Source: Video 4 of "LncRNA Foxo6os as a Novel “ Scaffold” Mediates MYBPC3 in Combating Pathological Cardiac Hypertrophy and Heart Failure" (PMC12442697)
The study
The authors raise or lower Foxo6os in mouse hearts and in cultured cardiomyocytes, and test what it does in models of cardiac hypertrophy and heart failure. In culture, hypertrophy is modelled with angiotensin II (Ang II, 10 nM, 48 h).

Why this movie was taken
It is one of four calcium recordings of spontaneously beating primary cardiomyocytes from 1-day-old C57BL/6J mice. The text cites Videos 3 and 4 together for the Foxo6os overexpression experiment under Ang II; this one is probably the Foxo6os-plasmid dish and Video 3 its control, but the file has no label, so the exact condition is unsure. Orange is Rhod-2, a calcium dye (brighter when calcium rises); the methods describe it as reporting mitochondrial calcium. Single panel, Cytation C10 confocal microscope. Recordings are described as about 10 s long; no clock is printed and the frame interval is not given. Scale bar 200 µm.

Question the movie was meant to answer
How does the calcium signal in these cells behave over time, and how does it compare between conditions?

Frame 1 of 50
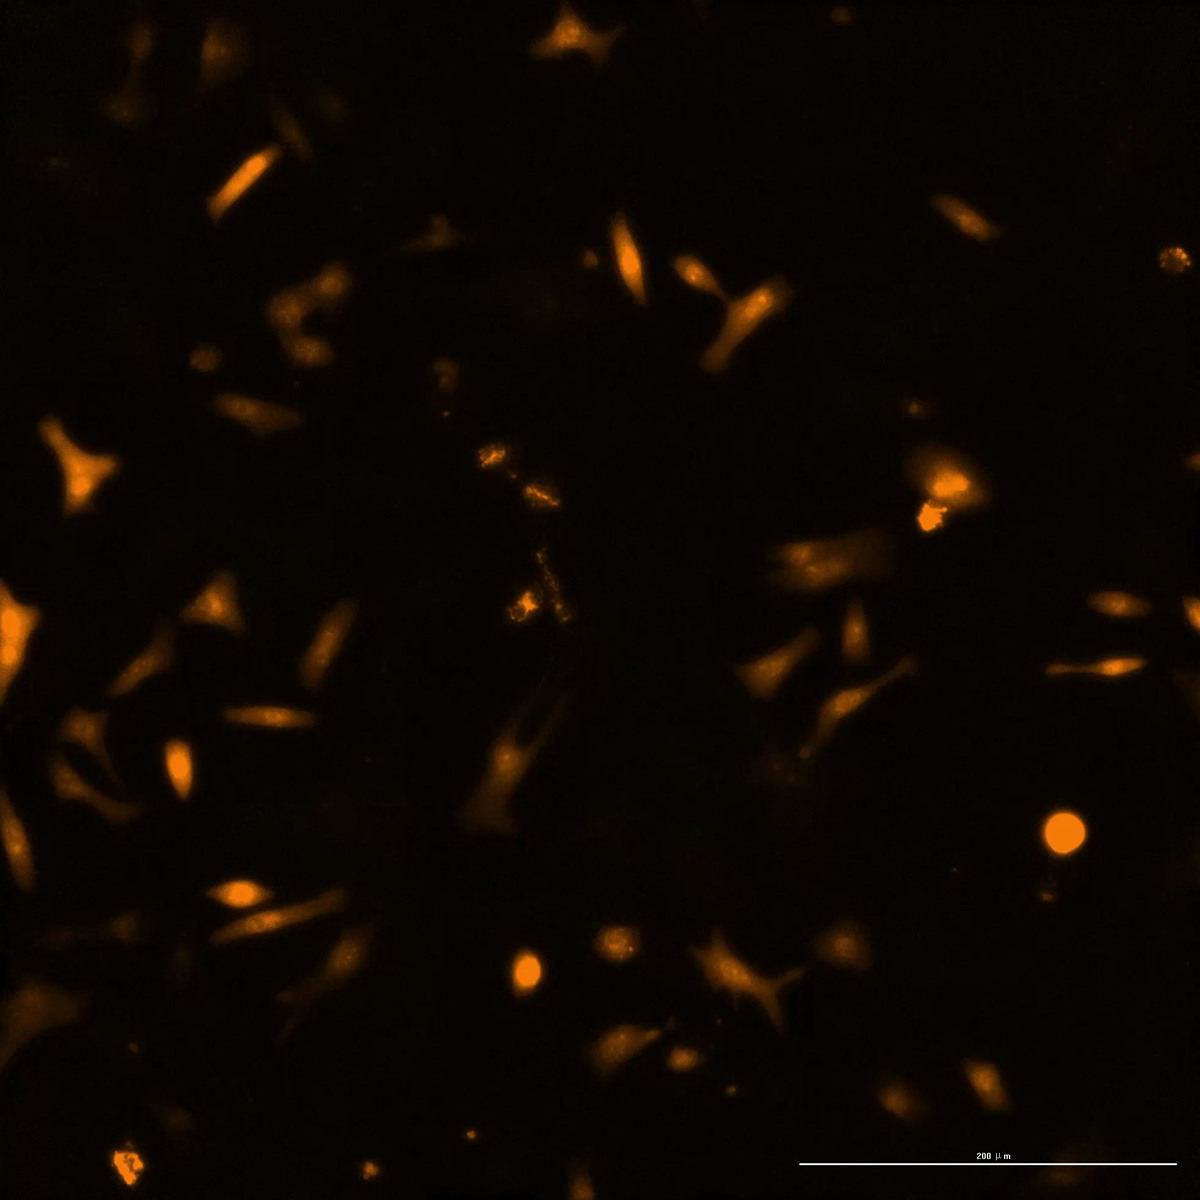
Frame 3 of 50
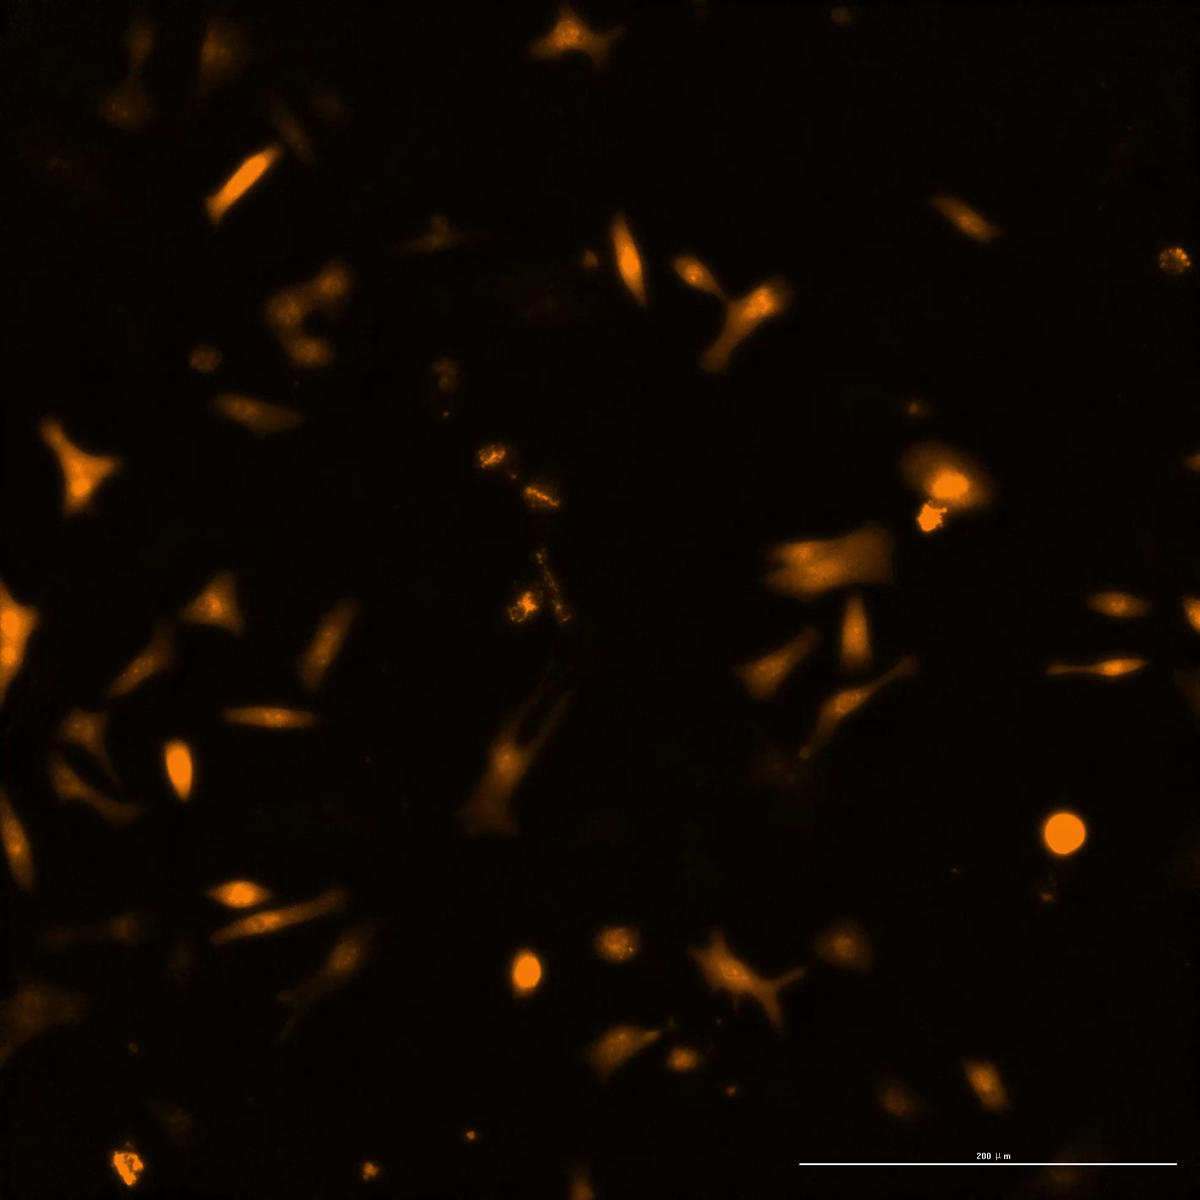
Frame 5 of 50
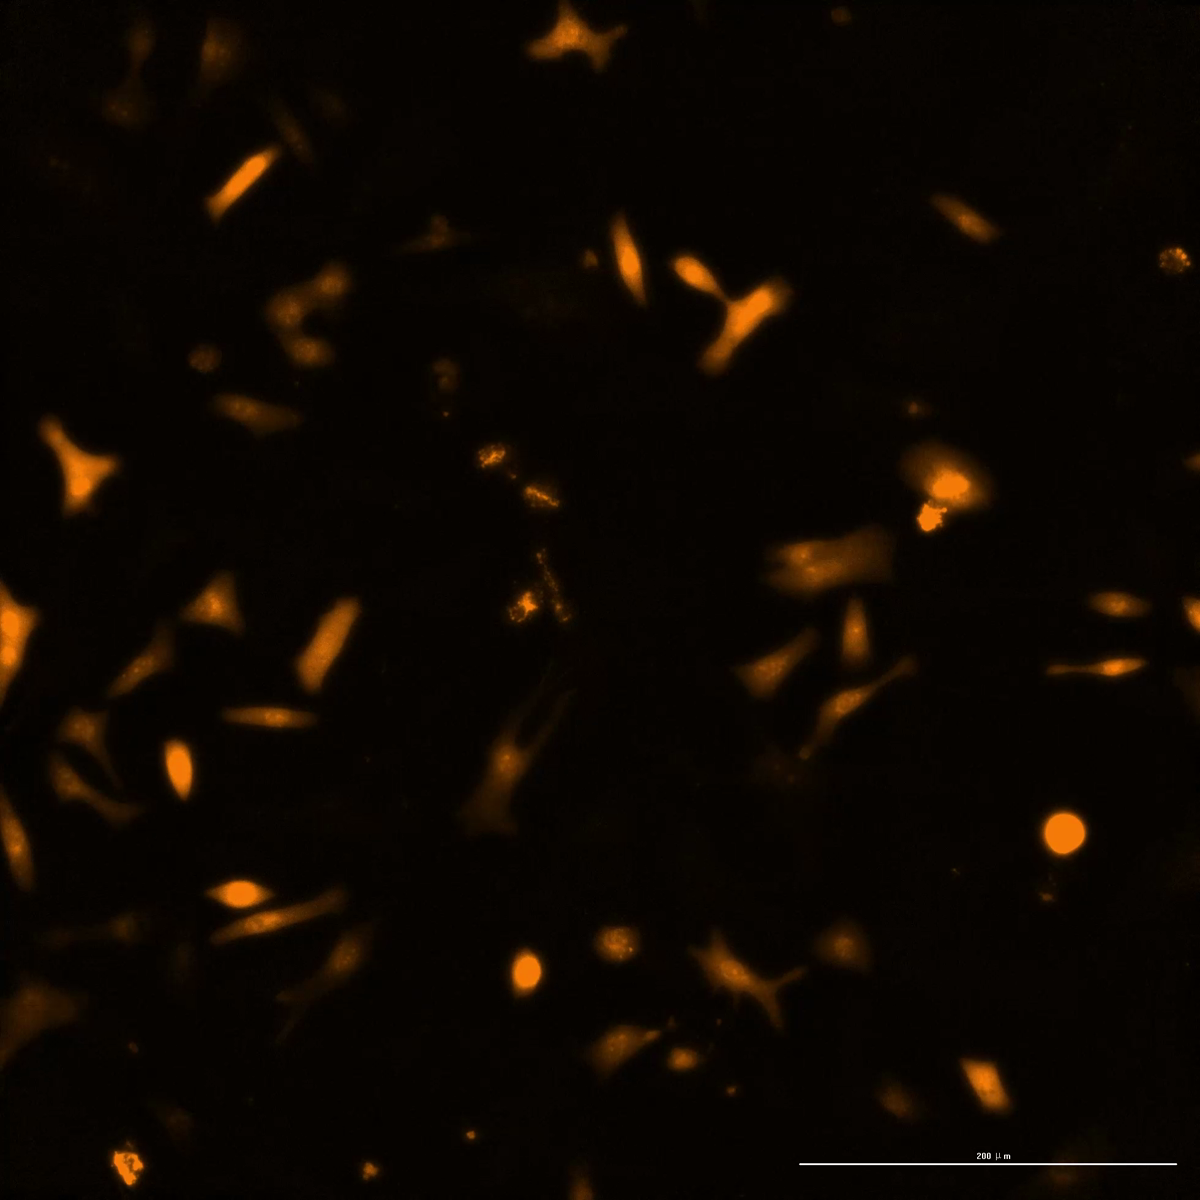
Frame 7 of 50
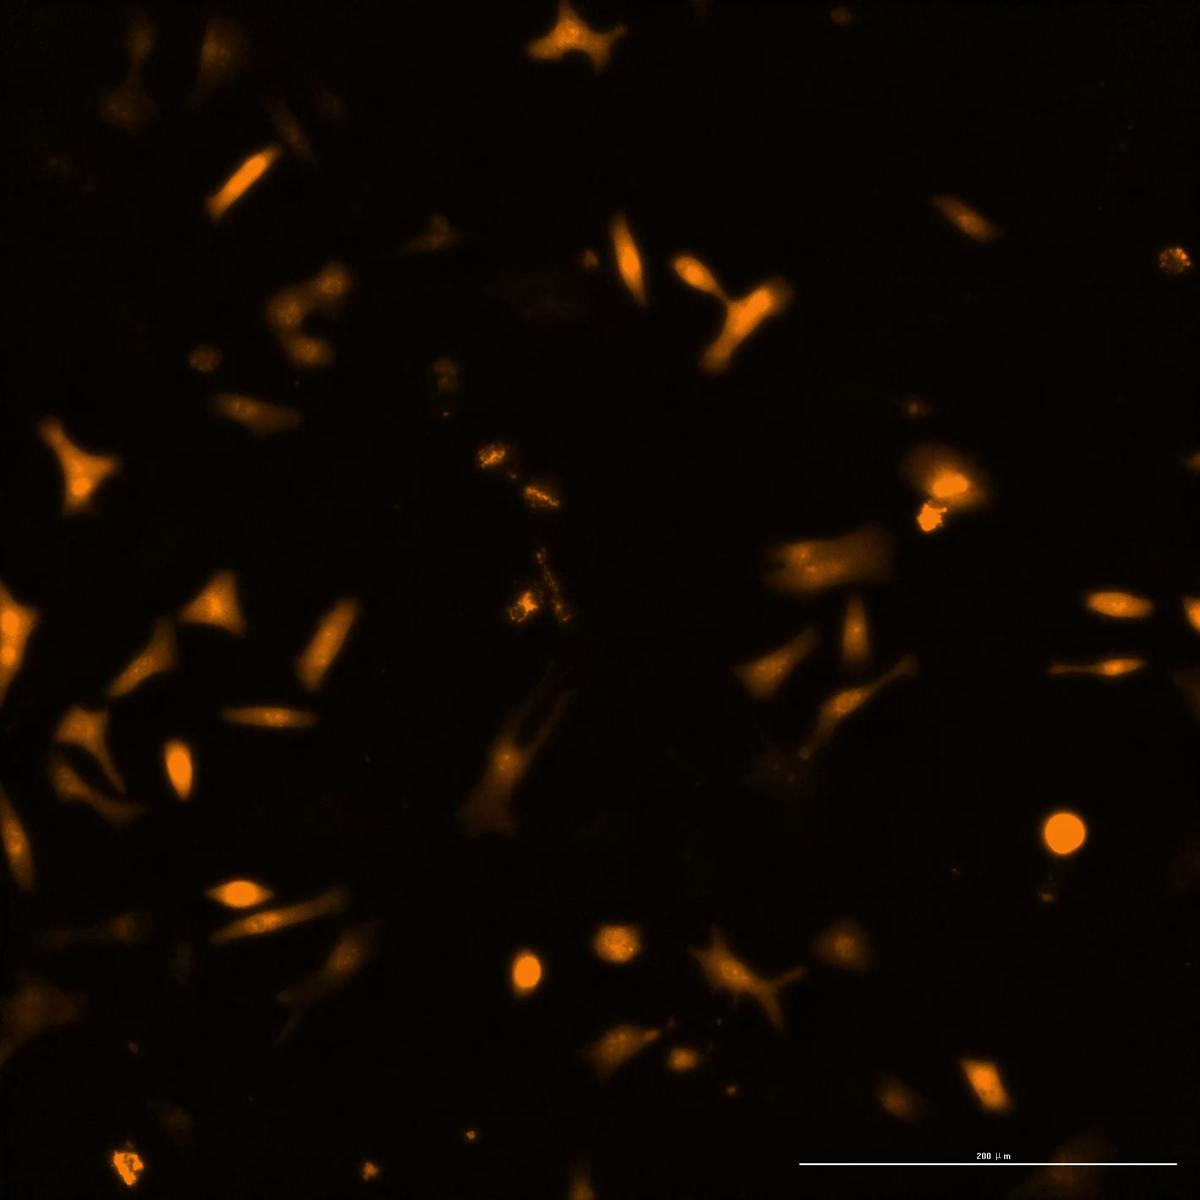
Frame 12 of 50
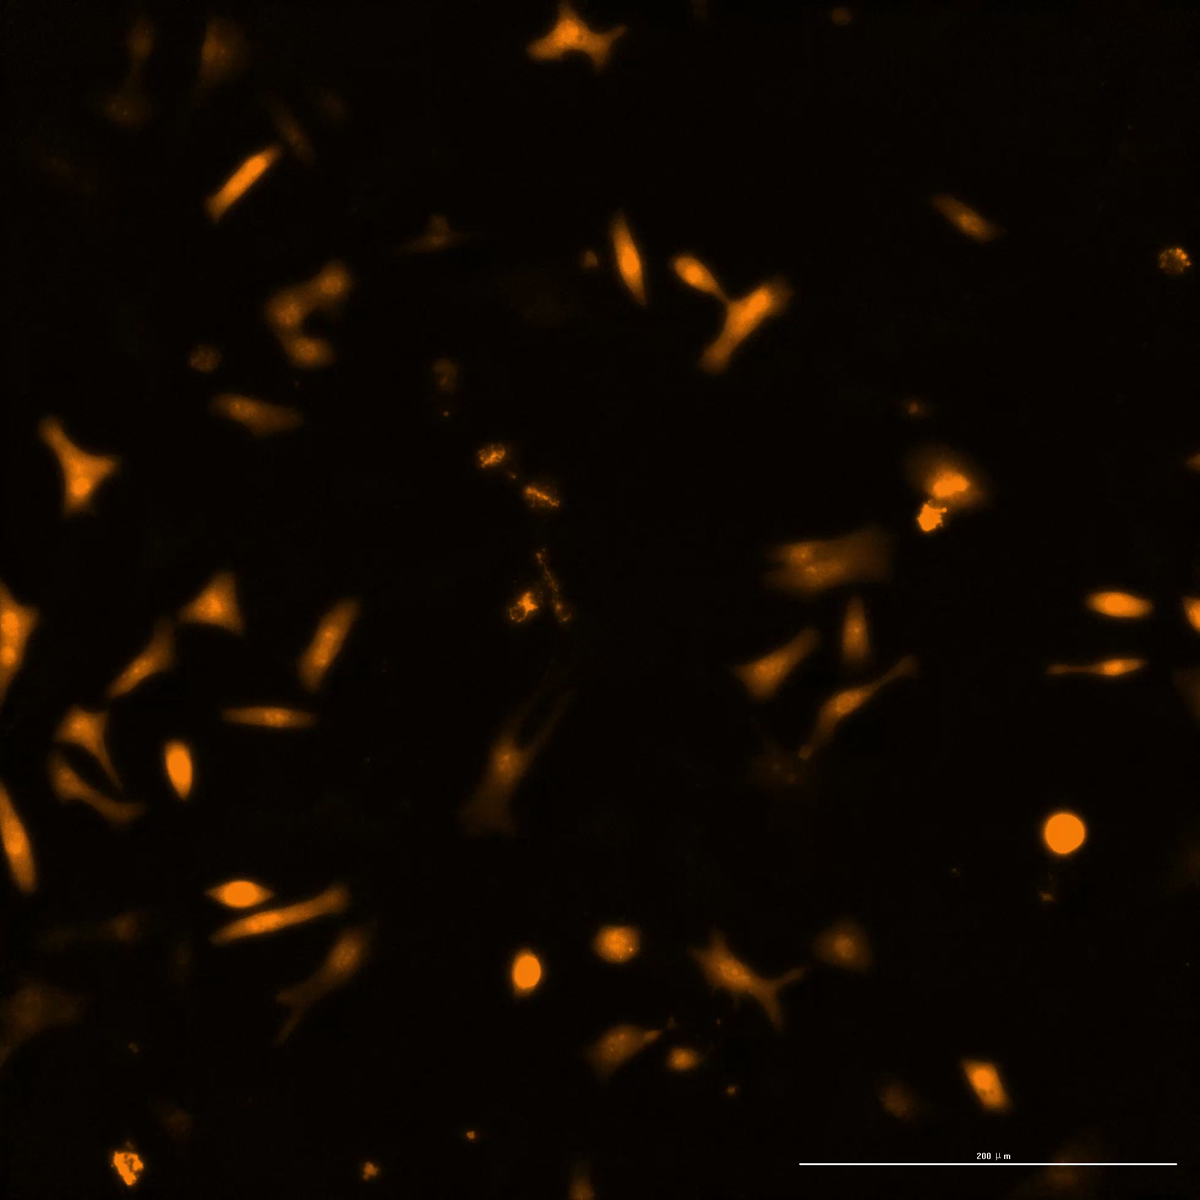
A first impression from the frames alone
Beating is lost and resting calcium rises from the moment recording starts. Seen: early frames have repeated rises in scattered cells. After about frame 20 these fade, and most cell regions sit on a higher plateau while debris and the saturated round cell dim slightly. A culture in steady state before recording should not start its transition just as the movie opens, and the notes report the same course in all four recordings. Inference: imaging itself (light acting on the loaded dye, reactive oxygen species, ryanodine receptor leak, loss of L-type current) may drive the change. If so, the calcium readout of the Foxo6os or Ang II comparison would partly measure tolerance to imaging. A recent medium, temperature or focus change is an alternative.

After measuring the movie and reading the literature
Heart cells fail as laser filming begins
In all four calcium films from this heart-cell study, rhythmic pulsing disappears (1 of 41 pulsing regions still pulses at the end) and the dye brightens in 170 of 204 live regions from the first frames on; the imaging light is the likely but untested cause, and the authors themselves blame it for limiting recordings to 10 seconds.

The tests that would prove light is the cause, such as a fresh field beside an exposed one, cannot be run on these four files. What follows separates what is seen from that inference.

Seen: newborn mouse heart cells should pulse steadily, but here they stop. In this movie 0 of 8 rhythmic regions are still rhythmic at the end, and over four movies 1 of 41. The counter is not at fault: early beats pasted onto the late baseline are recovered in 37 of 41. Meanwhile 40 of 56 live regions in this movie, and 170 of 204 overall, end more than 10% brighter, including 77 of 95 that never pulsed. Against the simple story, only 4 of this movie's 8 rhythmic regions brighten that much, and 5 regions dim. Debris dims while cells brighten, and drift is below half a pixel, so this is not focus or gain.

The cells fail in two ways. Rhythmic regions fade gradually. A separate group of 38 non-rhythmic regions jumps once and stays up, 37 of them in frames 4-22, though the detector finds later jumps equally well. None of the 38 is in a rhythmic region, so an abrupt switch does not explain the loss of beating.

Inferred: the course starts at frame 1 in four separate recordings and cannot be projected far back, so the start of recording probably triggers it. Light is the likely agent, about 80%; handling just before recording is not excluded. Reactive oxygen, ryanodine receptor leak and loss of L-type current are untested. Rhod-2 is uncalibrated, and dye leaving mitochondria may add to the brightening, although the texture evidence is absent in Video 3.

The authors say they recorded only 10 s because the cells could not survive the laser, so the general cause is theirs. Fig. 8A,B shows the oscillations dying away in every group, without comment. Read by eye, three of its four traces fit the frame-to-frame change of a movie better than its level, the best at r = 0.86; the control trace fits none. A difference plot would largely hide the rising baseline. The supplements add nothing on these recordings.

Calcium rise under illumination is a known hazard, summarised in a paper I opened that cites work in cardiac cells. The finding is therefore real but ordinary. Its use is as a caution: the published comparison was made while all four filmed fields were deteriorating, and one field per condition cannot tell whether Foxo6os alters that.

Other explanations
Temperature, medium or handling just before imaging: about 15%. For: cells sat in PBS for 30 min, which may sensitise them. Against: onset must be locked to frame 1 in 4 of 4 recordings and 30 min is far longer than this change. Not excluded.
Light-driven redistribution or unquenching of Rhod-2 rather than more calcium: about 25% as a contributor; still an imaging effect. For: cells look punctate early, diffuse with bright nuclei later (by eye); fine texture falls in Videos 1-2 (0.167 to 0.133; 0.121 to 0.108). Against: it falls only 0.103 to 0.096 in the main movie and not at all in Video 3 (0.089 to 0.090); one-frame jumps with overshoot look like calcium release.
Focus or drift: about 2%. Against: shift at most 0.45 px, cells jump singly, debris dims.
Display scaling or encoding: about 1%. Against: opposite trends in cells and debris.
Faster beating blurred by slow sampling, as sole cause: about 3%. Against: 77 of 95 peak-free regions also rise. A true beat-rate change cannot be measured at about 4 frames per beat.
Foxo6os or Ang II effect as the cause: about 2%. Against: 4 of 4 recordings show it.
Beating cells failing by an abrupt switch: not supported; 0 of 38 jumps occur in the 41 rhythmic regions.

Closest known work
Nearest, PMC12442697 (the source, opened): same cells and light; states loss of viability. Left over: the per-cell time course and that it occupies the analysed window.
Nearest outside, PMC11567556 (passages opened): summarises phototoxicity as reactive oxygen from excited fluorophores, a spontaneous rise of intracellular calcium and mitochondrial depolarisation. Its reference list names Lavi et al. 2003, J Biol Chem, 'Low Energy Visible Light Induces Reactive Oxygen Species Generation and Stimulates an Increase of Intracellular Calcium Concentration in Cardiac Cells', and Knight et al. on confocal imaging inducing calcium transients. I did not open those two; their titles nearly state the present claim. Differs: gut organoids there; no Rhod-2 cardiomyocyte course.
PMC9332902 (passages): calcium and voltage dyes can be phototoxic and limit recording in stem-cell cardiomyocytes.
PMC10659987 (passages): calcium dyes including Rhod-2 depress contraction; for iPSC cardiomyocytes they argue without excitation light, a dye effect that would not start at frame 1.
PMC8818789 (passages): uses reduced Rhod-2 with a mitochondrial marker; bears on the mitochondrial label here.
PMC5754453 (passages): only a caution on phototoxicity.
What is left as new: details (counts, timing, single jumps), not a new phenomenon.

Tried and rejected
Drift, repeated frames, saturation, gain and encoding tested and rejected. Jump detector checked by insertion, time reversal and debris; beat counter checked by splicing. My earlier idea that beating cells fail by an abrupt switch is rejected: 0 of 38 jumps are in rhythmic regions. Fig. 8 as level or detrended signal: worse than frame difference for the three matched traces; its control trace matches nothing. Cell shortening: outlines appear to grow when cells brighten, a threshold effect, so unusable. Loss of puncta as a general sign: absent in Video 3.

